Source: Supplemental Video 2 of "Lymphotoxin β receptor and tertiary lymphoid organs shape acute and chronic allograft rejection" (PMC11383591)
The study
The authors study tertiary lymphoid organs (TLOs), ectopic lymph node-like structures in chronically inflamed tissue. They use mouse kidney transplants and two-photon intravital imaging under the kidney capsule of anaesthetised mice.

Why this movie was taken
To follow transferred B cells in kidney TLOs before and after antigen. Hosts are RIP-LTα mice, which form kidney TLOs spontaneously, with CD11c-YFP bone marrow. NP-specific B cells and OT-II CD4 T cells were injected a day before imaging; the antigen is NP-ovalbumin with adjuvant. Three panels, left to right: 0 (no antigen), 1 day and 3 days after immunization. Cyan: capillaries (Evans Blue); green: dendritic cells (YFP); red: B cells (CellTracker Red); blue: OT-II cells (CFP). White lines drawn later are B cell tracks. The authors recognise TLOs by missing normal capillary structure and gathered dendritic cells. Recordings last about 30 min per site; individual clips are looped. No clock is shown; frame interval and scale bar length are not given for the movie.

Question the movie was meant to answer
How do B cells move within a TLO, and does their movement differ before and after antigen?

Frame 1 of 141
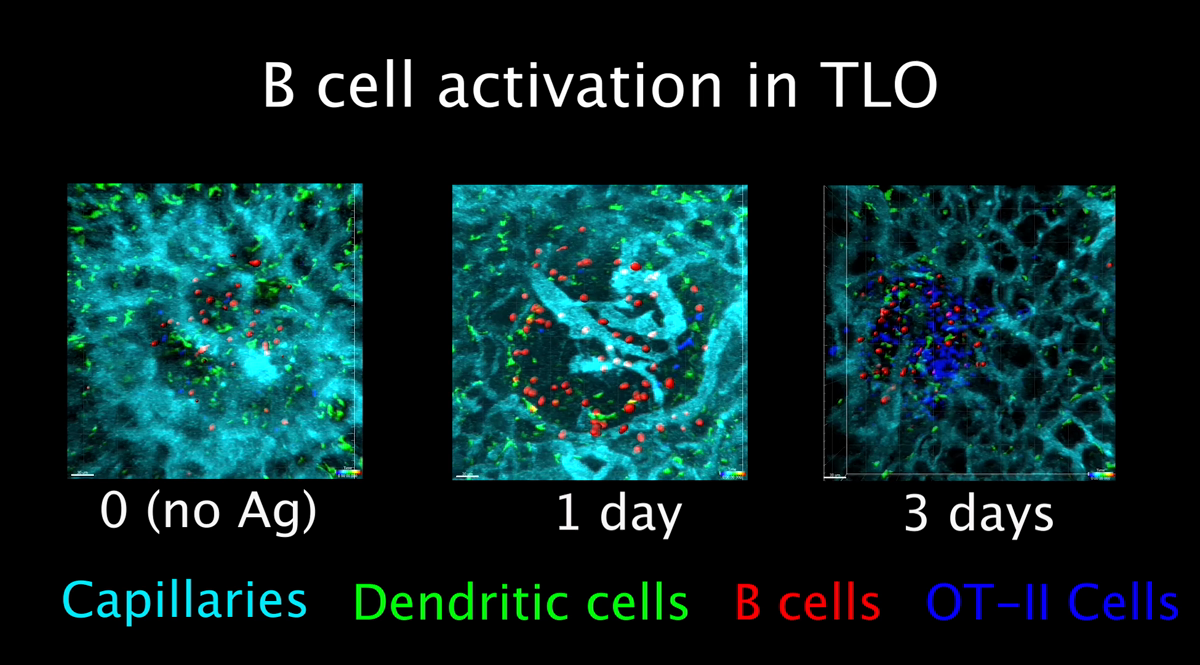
These kidneys carry tertiary lymphoid organs: lymphotoxin-α expressed from the RIP transgene drives lymphoid tissue to form where filtering tissue should be. In lymph nodes, chemokines keep naive B cells crawling through follicles and T cells through neighbouring zones. Antigen caught by the B cell receptor then sends B cells toward the T cell border, where they present peptide to helper T cells. The experiment asks whether a TLO supports the same search and response, using NP-specific B cells and ovalbumin-specific OT-II cells that the linked antigen NP-ovalbumin can bring together.

Without antigen, transferred B cells have already homed to the TLO, gathering with dendritic cells and a few OT-II cells where the capillary mesh is interrupted, so entry does not require cognate antigen. At 1 day, B cells are scattered around a capillary-poor area crossed by wide vessels, many near its dendritic cell-lined margin; OT-II cells remain sparse. At 3 days, OT-II cells form a dense cluster with B cells among them and mostly to one side, probably reflecting T cell proliferation, although recruitment, retention or differences between sites could contribute. Intermixing permits T–B help but does not prove contact, and motility cannot be judged yet.

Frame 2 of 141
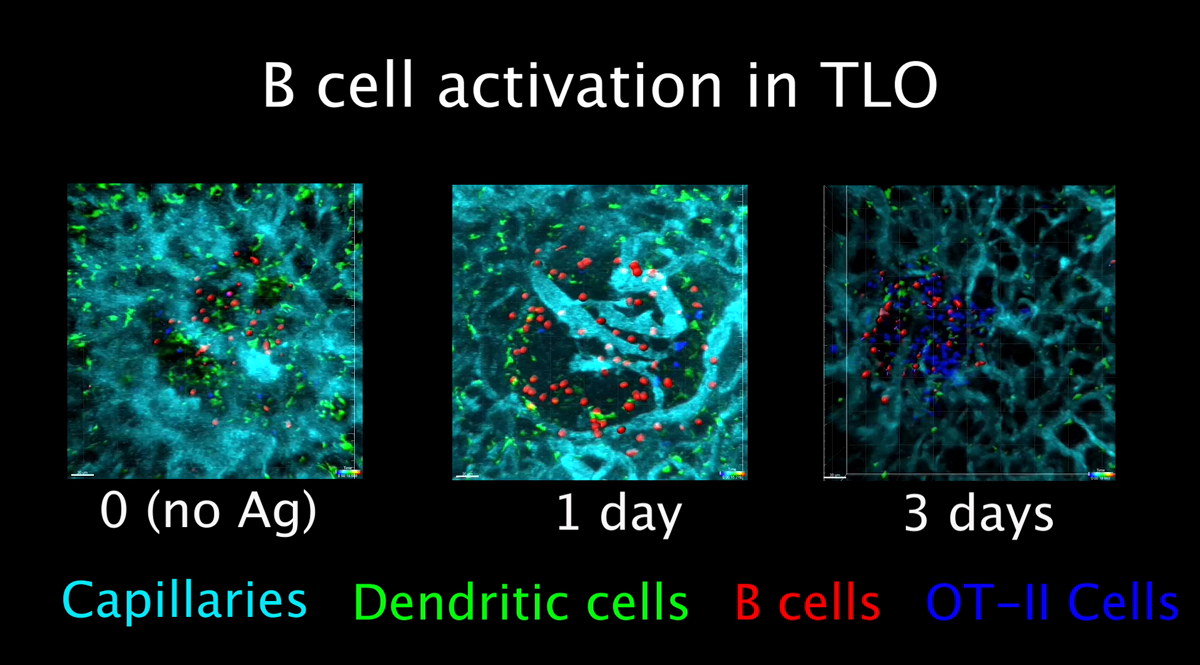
Without antigen, most B cells stay close to where they were while a few reshape or shift slightly. One elongated cell at the upper edge of the TLO bends, and its neighbour moves a short way toward it. Such shape changes fit amoeboid crawling, in which actin pushes the front and myosin draws in the rear, but one step cannot separate crawling from jostling in place. Nearby OT-II cells rearrange more, and one now overlaps a B cell. T cells also outpace B cells in lymph nodes, and without antigen this overlap is probably a passing encounter or cells at different depths.

At 1 day, the B cells largely hold their arrangement around the wide vessels. At 3 days, B cells still surround and mix with the OT-II cluster, but the capillary pattern changes too, so tissue or focal drift could explain their displacement and the cluster's sparser appearance. No antigen-dependent difference in motility is established yet.

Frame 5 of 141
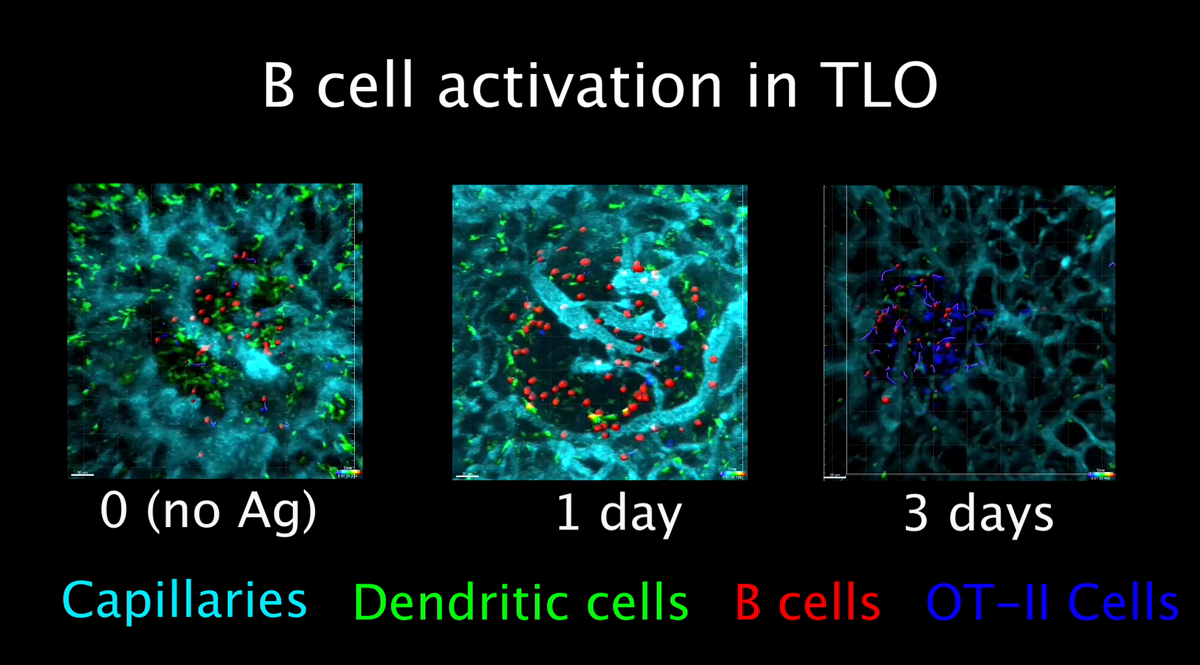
By 3 days after antigen, B cells are crawling actively through and around the OT-II cluster. Many now trail short tracks, bent or pointing in different directions. Tissue drift would carry neighbours along together, so it cannot account for all the displacement I was cautious about earlier. Such wandering brings B cells repeatedly within reach of helper T cells, though stable pairing is not shown.

Without antigen, movement is patchier: the B cell at the TLO's upper edge rounds up, then draws close to its neighbour, leaving a short track, and a few B cells near the lower margin also trail tracks. Most central B cells barely shift among largely stationary dendritic cells. The B cell–OT-II overlap has resolved, which supports a passing encounter or depth overlap.

At 1 day, most B cells still keep their places around the wide vessels, but a few already trail short tracks between the vessels and along the margin. The small clocks in the panels put all three clips only 65 to 82 seconds from their start, so this is a comparable early moment, too short to say that antigen has slowed or quickened anyone.

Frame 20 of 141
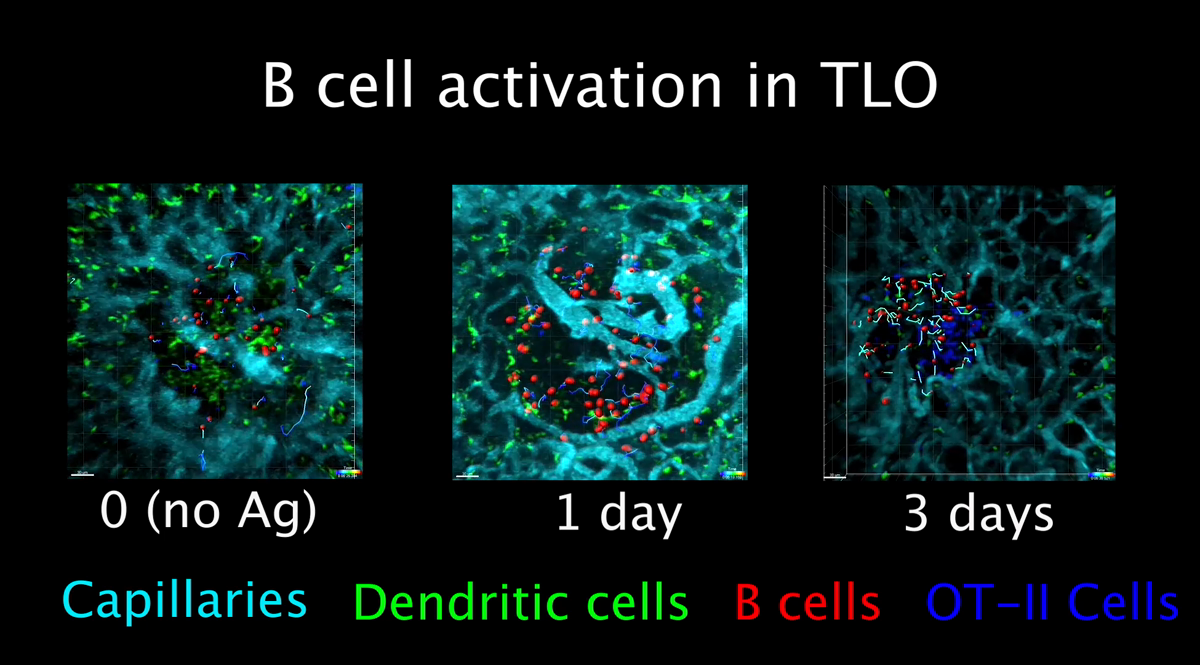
B cells are crawling at all three stages, and most remain inside the TLO as they move, but at different paces. The panel clocks show frames 16 to 21 seconds apart, so paces can be compared. Over the first five to six minutes the median B cell covers ground nearly twice as fast at 1 day as without antigen, and about 3.5 times as fast at 3 days. One site per stage cannot tie this to antigen.

Without antigen, the farthest travellers are peripheral. One B cell arcs across the TLO's upper edge, another loops outside the lower margin and then runs a long, fairly straight course beside the capillaries, and the lowest outlying cell moves away, turns, and crawls back toward the TLO. Central B cells hardly exceed the measurement noise, so local chemokines and stromal contacts probably hold them.

At 1 day, winding tracks cross the lower pocket, yet about half the B cells still move little. At 3 days, nearly every B cell takes a kinked path while the population stays beside and within the OT-II cluster, consistent with repeated local searching.

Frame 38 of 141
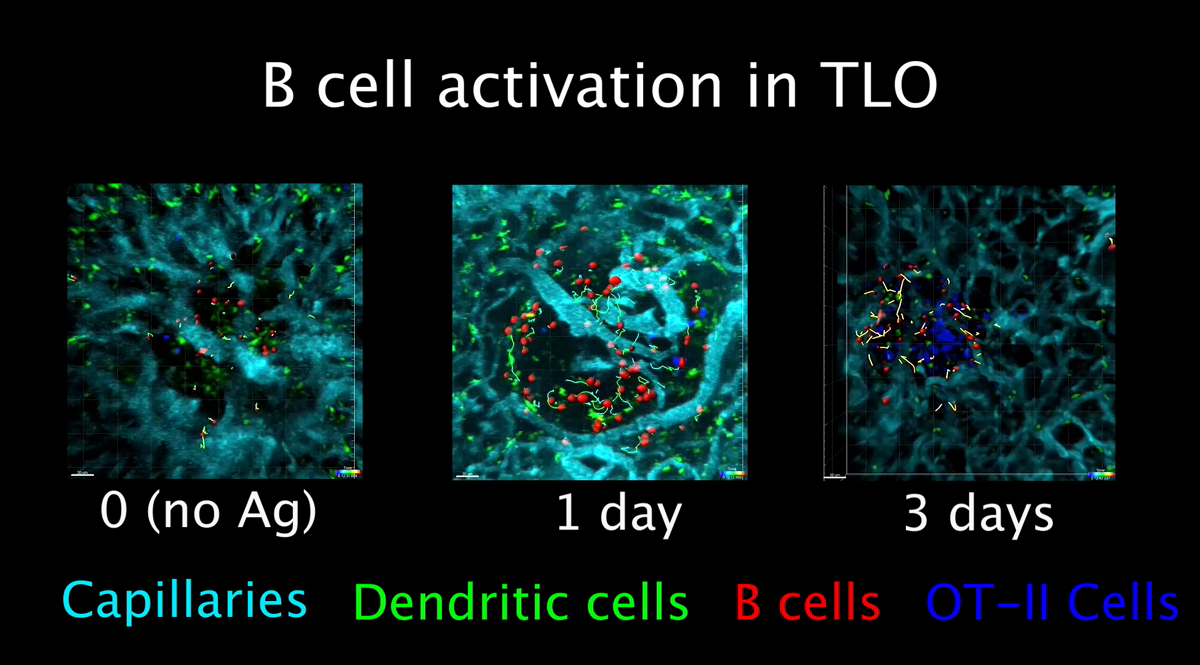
At 3 days, B cells keep crawling without dispersing: their kinked paths concentrate beside the OT-II cluster and along its flanks, with fewer through its densest part. A rounded B cell just below the TLO stays put while others travel, so motility varies from cell to cell. One B cell leaves the cluster's edge, runs to a neighbouring capillary, stalls there and then fades from view; this could be an exit, but it may simply have left the imaged depth.

At 1 day, B cells wind through the lower pocket and follow its dendritic cell-lined margin, probably guided by stroma or chemokines. One B cell has settled beside OT-II cells near the wide vessel for about four minutes, overlapping one of them by the end. That is longer than a glancing pass and fits an attempt at T cell help, but depth overlap and cognate recognition cannot be judged.

Without antigen, central B cells still barely travel. The peripheral runners' long trails shrink because the upper-edge runner has stopped and the lower runner has left view. B cell movement thus remains greater at both sites imaged after antigen, although each stage is a single site.

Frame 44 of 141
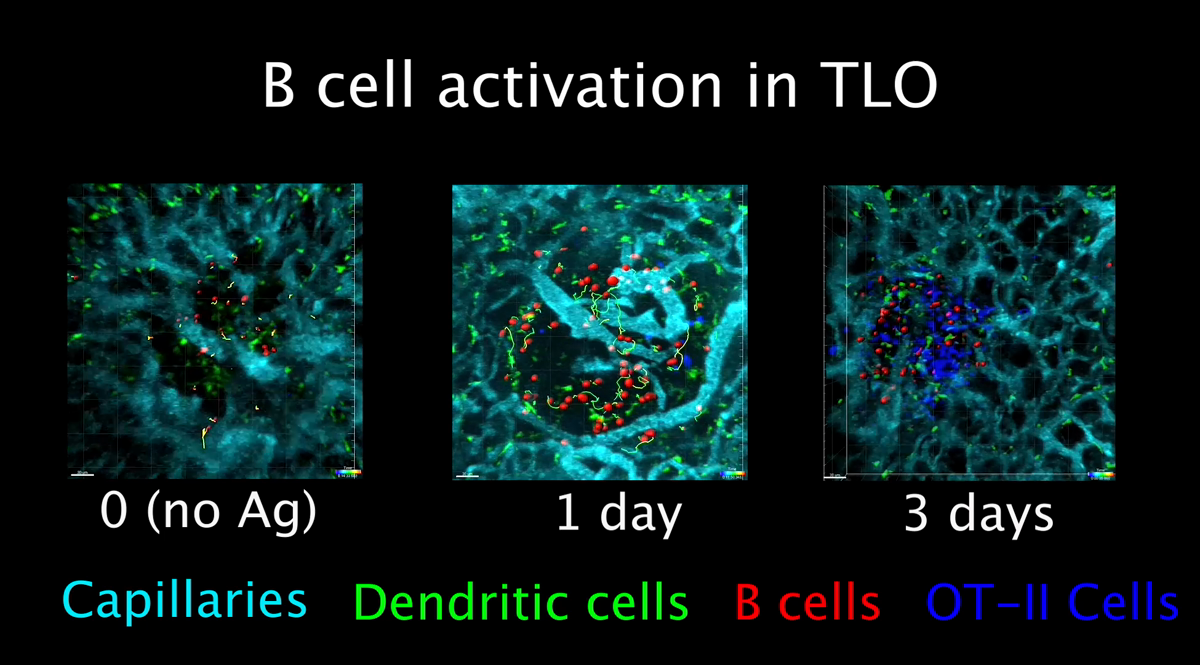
At 3 days, B cells complete the displayed recording, about 14 and a half minutes long, still confined around the OT-II cluster, their bent recent paths lying along its flank and edges rather than fanning into the kidney. The clip then restarts, so the vanished tracks and suddenly denser cluster are not a T cell influx. Capillaries and dendritic cells brighten with the OT-II cells at this reset, so the cluster's thinning during the clip was probably largely focal drift or signal loss rather than T cell dispersal. A rounded B cell below the TLO occupies the same place throughout, a prolonged arrest beside motile neighbours; why it stops is unknown.

At 1 day, the B cell that had settled beside OT-II cells near the wide vessel moves off along the margin, while a second B cell coming down from the vessel's edge touches and passes it. The association with OT-II cells was therefore sustained for minutes but not permanent, as expected of motile B–T contact or of slow scanning; the movie cannot separate these. Without antigen, central B cells stay nearly fixed, while a lower-margin cell keeps its longer trail.

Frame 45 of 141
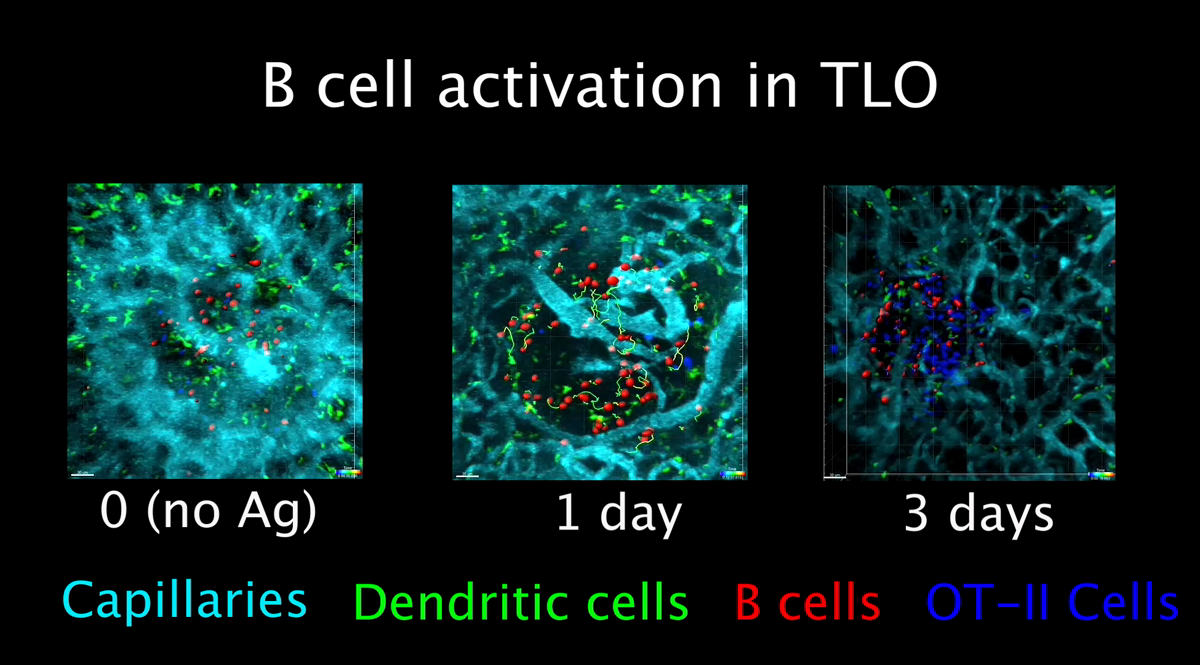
Without antigen, B cells have completed the displayed recording still within the TLO, and the clip now restarts. Several B cells near the TLO's centre and along its capillary border occupy almost the same places at the end and the start, which fits local confinement, although cell identity cannot be proven across the reset. The added B cells and OT-II cells are not new arrivals: capillaries and dendritic cells brighten with them, so focal drift or signal loss probably hid many cells by the end. Cells hidden this way cannot be judged, but most core cells that stayed visible also hardly moved.

At 3 days, the OT-II cluster thins within a single step as capillaries and dendritic cells dim too. T cells would not disperse this abruptly, so the change is mainly optical, and B cells remain around the cluster. At 1 day, B cells continue along their winding paths with little new displacement.

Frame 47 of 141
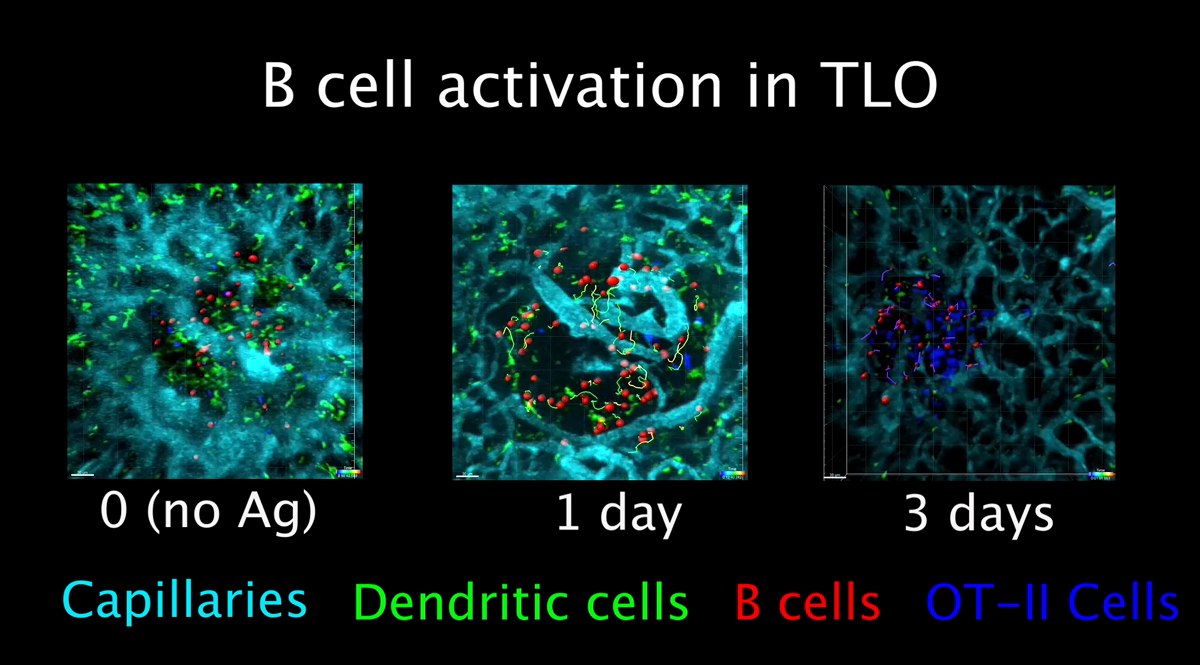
Without antigen, B cells and dendritic cells share the TLO unevenly. As the capillary haze clears, dense dendritic cells appear in the lower capillary-poor pocket; this is probably a depth shift, because cells could not fill it so quickly. Several of the sparse OT-II cells lie in or beside that pocket, whereas most B cells sit in the upper pocket, where dendritic cells are mixed among them, and along the capillaries between. This could be rudimentary T and B zoning, as in lymph nodes, but so few OT-II cells cannot establish it.

The looped clip repeats the upper-edge B cell's change from elongated to bent to rounded, while an OT-II cell overlaps a nearly stationary B cell for two successive views, about 20 seconds apart. That encounter is brief but not instantaneous, and depth overlap remains possible.

At 3 days, short, variously directed tracks regrow as B cells crawl around the OT-II cluster, again a replay rather than independent evidence. At 1 day, B cells barely shift.

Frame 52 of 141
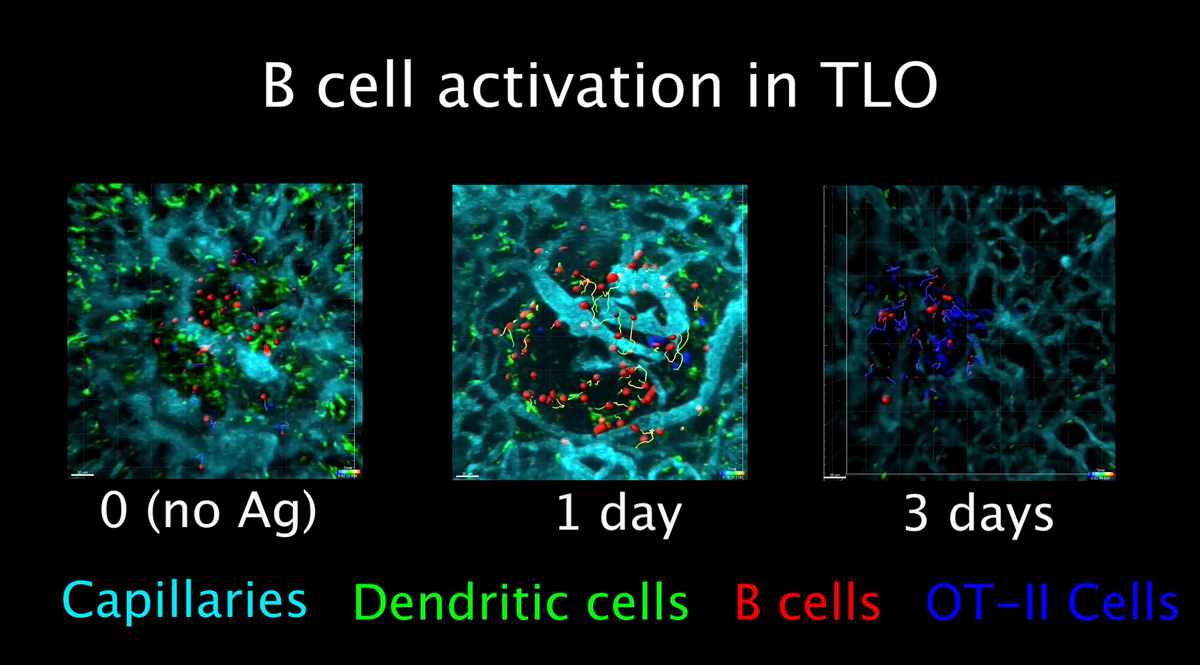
Without antigen, B cells at the TLO's core hold their positions while those at its edges wander. The cluster in the upper pocket keeps almost the same arrangement among its dendritic cells, whereas the upper-edge pair reshapes and trails a bent path. Several B cells beyond the lower margin shift short distances, one of them moving away from the TLO. Because the core cells stay visible, their short displacement reflects real confinement here, not just lost cells; chemokines or stromal adhesion probably retain them. The B cell–OT-II overlap separates quickly, so it was brief.

At 3 days, kinked paths lengthen around the OT-II cluster while the rounded B cell below it stays put. Visible B cells drop as signal dims and then partly return, and early track shading resembles OT-II cells, so neither B cell loss nor T cell spread can be inferred. At 1 day, B cells make only small advances along their existing routes.

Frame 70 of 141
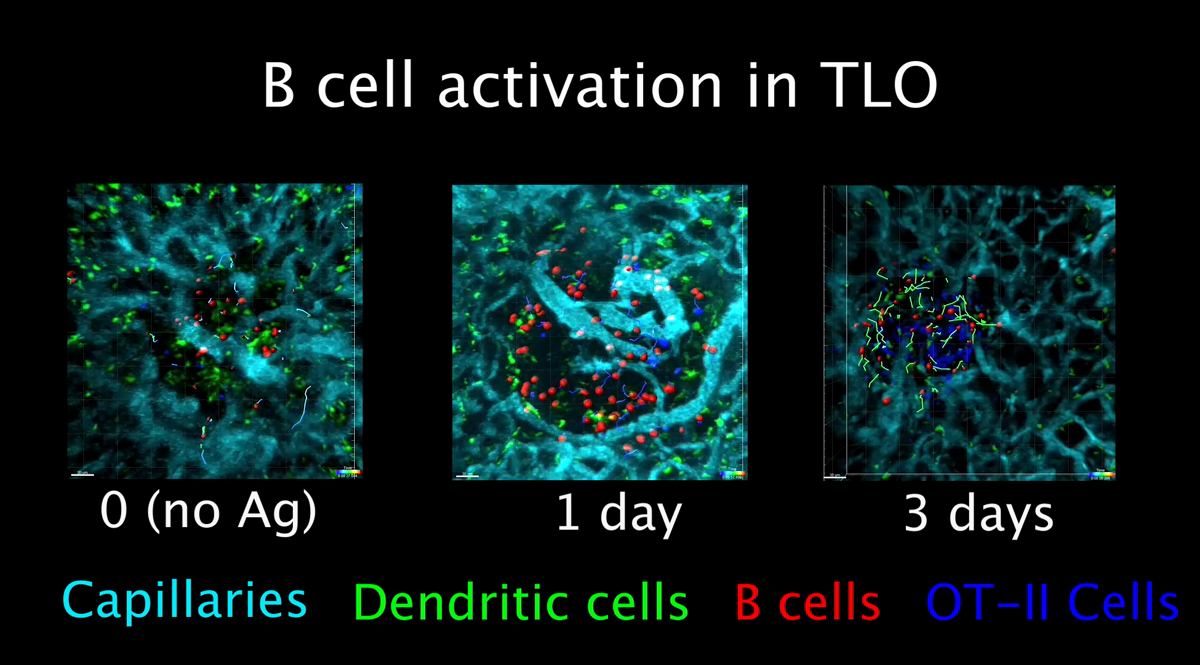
At 1 day, B cells finish the displayed recording still inside the TLO, having wound along its margin and between the wide vessels rather than dispersing into the kidney. In the last minute before the restart, at least two B cells crowd against an OT-II cell at the vessel's edge and overlap it, so B cells do meet helper cells here, although depth overlap is possible. Some final paths are long and looping, others stay very short, so motility varies widely. The clip then restarts: the tracks vanish and the cells redistribute at once, which is not a new wave of entry. As short tracks regrow, B cells spread through the lower pocket. B cells overlapping the vessel could lie above, below or inside it, so this does not show trafficking across its wall.

At 3 days, the replay again builds dense, kinked paths around the OT-II cluster, and one track reaches from its edge toward a neighbouring capillary. Without antigen, the lower-margin runner again makes a long track while core B cells barely travel. Regional confinement thus persists alongside crawling, but these replays add no independent evidence of an antigen effect.

